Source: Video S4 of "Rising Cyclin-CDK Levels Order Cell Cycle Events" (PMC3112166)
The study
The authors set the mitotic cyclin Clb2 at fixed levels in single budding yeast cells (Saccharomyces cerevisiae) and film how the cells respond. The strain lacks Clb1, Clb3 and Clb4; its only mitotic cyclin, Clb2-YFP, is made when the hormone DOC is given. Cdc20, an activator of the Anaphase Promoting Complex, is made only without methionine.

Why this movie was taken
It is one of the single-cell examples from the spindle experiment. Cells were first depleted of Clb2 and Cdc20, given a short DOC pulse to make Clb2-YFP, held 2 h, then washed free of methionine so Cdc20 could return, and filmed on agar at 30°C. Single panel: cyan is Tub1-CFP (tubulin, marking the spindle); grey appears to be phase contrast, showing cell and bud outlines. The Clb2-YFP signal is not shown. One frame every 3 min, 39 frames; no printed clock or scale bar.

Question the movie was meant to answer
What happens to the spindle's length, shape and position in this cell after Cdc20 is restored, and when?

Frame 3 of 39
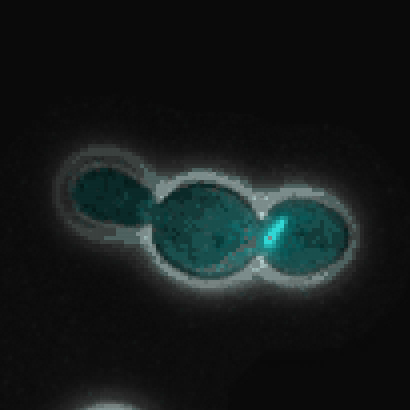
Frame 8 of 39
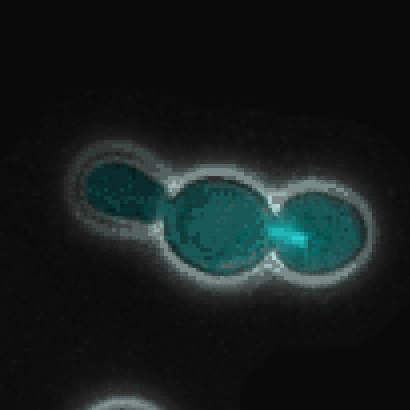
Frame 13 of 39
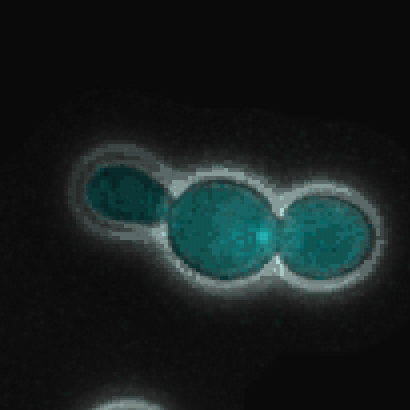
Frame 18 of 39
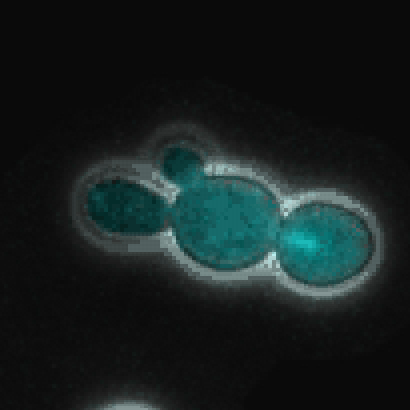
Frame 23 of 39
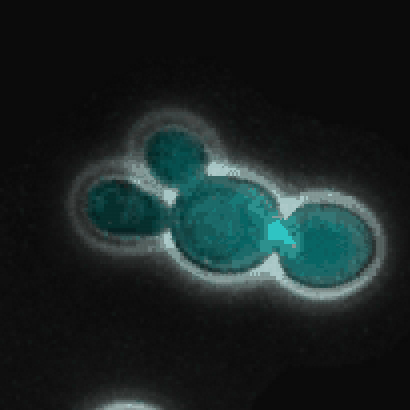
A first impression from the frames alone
The old bud loses its hold on the spindle as the new bud grows. Seen: in the first 18 frames the spindle is repeatedly wholly or mostly inside the right-hand bud (frames 3, 5, 7, 8, 9, 12, 18). Once the new bud is growing, it usually stops at or in the right-hand neck (23, 27, 29, 31, 34). By the notes it fully enters that bud again only at frame 26, which I cannot recheck here. From frame 32 on it is at or in the new bud's neck more often than not (32, 33, 35, 36, 39). Visits toward the right-hand neck fall at about frames 29, 31, 34 and 38, so gaps seem to lengthen, though there are few events. Inference: capture or pulling capacity may be shared and gradually redistributed to the bud with active polarity, or the new bud may simply pull back from the opposite side. The spindle also enters the new bud only partway, so its narrow neck may limit entry.

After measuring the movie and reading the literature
Stalled yeast spindle gradually leaves its old bud
In one yeast cell stuck before division, the chromosome-separating spindle entered an old bud less and less, never fully in the last 13 of 39 frames, and came to shuttle between that bud's neck and a newer bud's neck; whether the new bud caused this is untested.

The test the causal claim needs, many rebudding and non-rebudding cells under the same treatment, cannot be run: only one movie shows a short spindle in a rebudding cell. What follows is one cell.

The cell has two buds and a short spindle that never elongates; a third bud appears at frames 17-18. I segmented the spindle in all 39 frames and measured how much lay beyond the right neck. It was at least 80% in the old right bud in 6/17 frames, then 2/9, then 0/13; any crossing fell from 14/17 to 5/9 to 3/13. A change-point permutation gives p=0.007, treating frames of one cell as samples.

The timing counts against a tight link to the new bud. Full entries were 5/9 in frames 1-9 but 1/8 in 10-17, before clear bud growth, and recurred at 18 and 26 with the bud present. With the split at 17 the full-entry comparison is p=0.059. Claimed visits at 34 and 38 do not cross the right neck. The new bud's gain, 2/12 to 5/10 frames near its neck, is not significant (p=0.17), and entry is partial.

After the bud appears the spindle shuttles between the two necks and, in nine between-neck frames, lies 10.7 degrees from their joining line. That fits poles pulled toward opposite buds, but confinement could contribute and several neck frames deviate by 25-39 degrees.

Controls are thin. In the single S2 cell, with one bud, occupancy stays 0.61 then 0.60, though its treatment differs. In S3, after anaphase, foci move toward growing outgrowths, but the mother's focus is back in the mother body at frames 31-35 while the bud still lengthens. S1 has polarity marker but no tubulin. S5 frames were not viewed.

I still favour simple competition between two buds, at about 45%; slow drift in one cell is a serious rival at about 30%. Redistribution of shared capture machinery cannot be separated, since no Kar9, dynein or polarity marker is shown. The lack of Clb4 makes engagement of both poles plausible, by inference only.

The source paper reports that the spindle does not elongate. Figure 5B appears to show this cell at six times, with the spindle at the new bud at 108 min, without comment. Repeated transit of arrested spindles is known (PMC5365125). What is left as new, from nine searches, is an old-versus-new-bud setting seen once.

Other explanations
1. Slow drift or chance in one cell, unrelated to the new bud: about 30%. For: the fall starts before the bud is clear (5/9 to 1/8), and at frame 16 the spindle had already crossed to the left side. Against: change-point p=0.007; no decline in the S2 cell. Not tested in a same-treatment cell without rebudding.

2. Redistribution of a shared capture or pulling pool to the polarised bud: about 15%. For: the last full entry (26) precedes a second outgrowth on the new bud (28), and new-neck visits go from 2/12 to 5/10. Against: p=0.17; partial entry only; S3 return to the mother at 31-35; no cortical protein imaged, and opposing pull predicts the same.

3. Geometry, a longer spindle or narrower right neck: about 7%. For: apparent length rises 40 to 54 px. Against: measured right-neck width shows no clear fall (mostly 35-46 px, outliers 28, 32, 58); the spindle still threads it at 27, 29, 31; in S2 it lengthens yet is in the bud at 35, 37, 38. Geometry may still explain partial new-bud entry and some alignment.

4. Imaging artefact: about 3%. Early frames drift (landmarks were set per frame) and late display gain rises, but position relative to necks is visible by eye and no repeated frames were found.

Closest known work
Nearest, opened: PMC5365125. Cdc20-depleted yeast; short spindles repeatedly cross the neck, about 38% of cells showing complete displacement in 15 min, presumed pulled by cytoplasmic microtubules. Same: repeated abrupt transit in arrest. Different: one mother-bud pair in the passages read. Left as new: declining old-bud entry and shuttling between old and new necks, in 1 cell.

PMC7895971 (opened): Kar9-Myo2 draws poles to the bud, both poles if Kar9 is symmetric; Cdk1/Clb4 breaks symmetry. Same: possible machinery. Different: no choice between buds in the passages read.

PMC3983083 (not opened, a check, search opening only): Kar9 and dynein routes; astral microtubules pivot to find anchor sites.

PMC10120774 (not opened, a check, search opening only): Cdk1 inhibition causes rebudding without cytokinesis.

Nine searches returned no paper whose title or opening describes spindle redistribution between old and new buds. Older closed literature was out of reach.

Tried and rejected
An automatic S2 neck from mask width jumped between frames; phase-bright wedges replaced it. Both gave no significant decline (0.63 to 0.53, p=0.43; 0.61 to 0.60, p=0.72). Bud areas from a cyan threshold rise partly from brightness, so early left-bud growth is not claimed. A doubled step size along the neck-to-neck line (0.23 to 0.48) was dropped, since before the bud one end of that line did not exist. Lengthening gaps: unsupported. S3 is not a repeat because its spindle had already elongated by frames 5-7, and its foci do not stay in growing buds throughout.

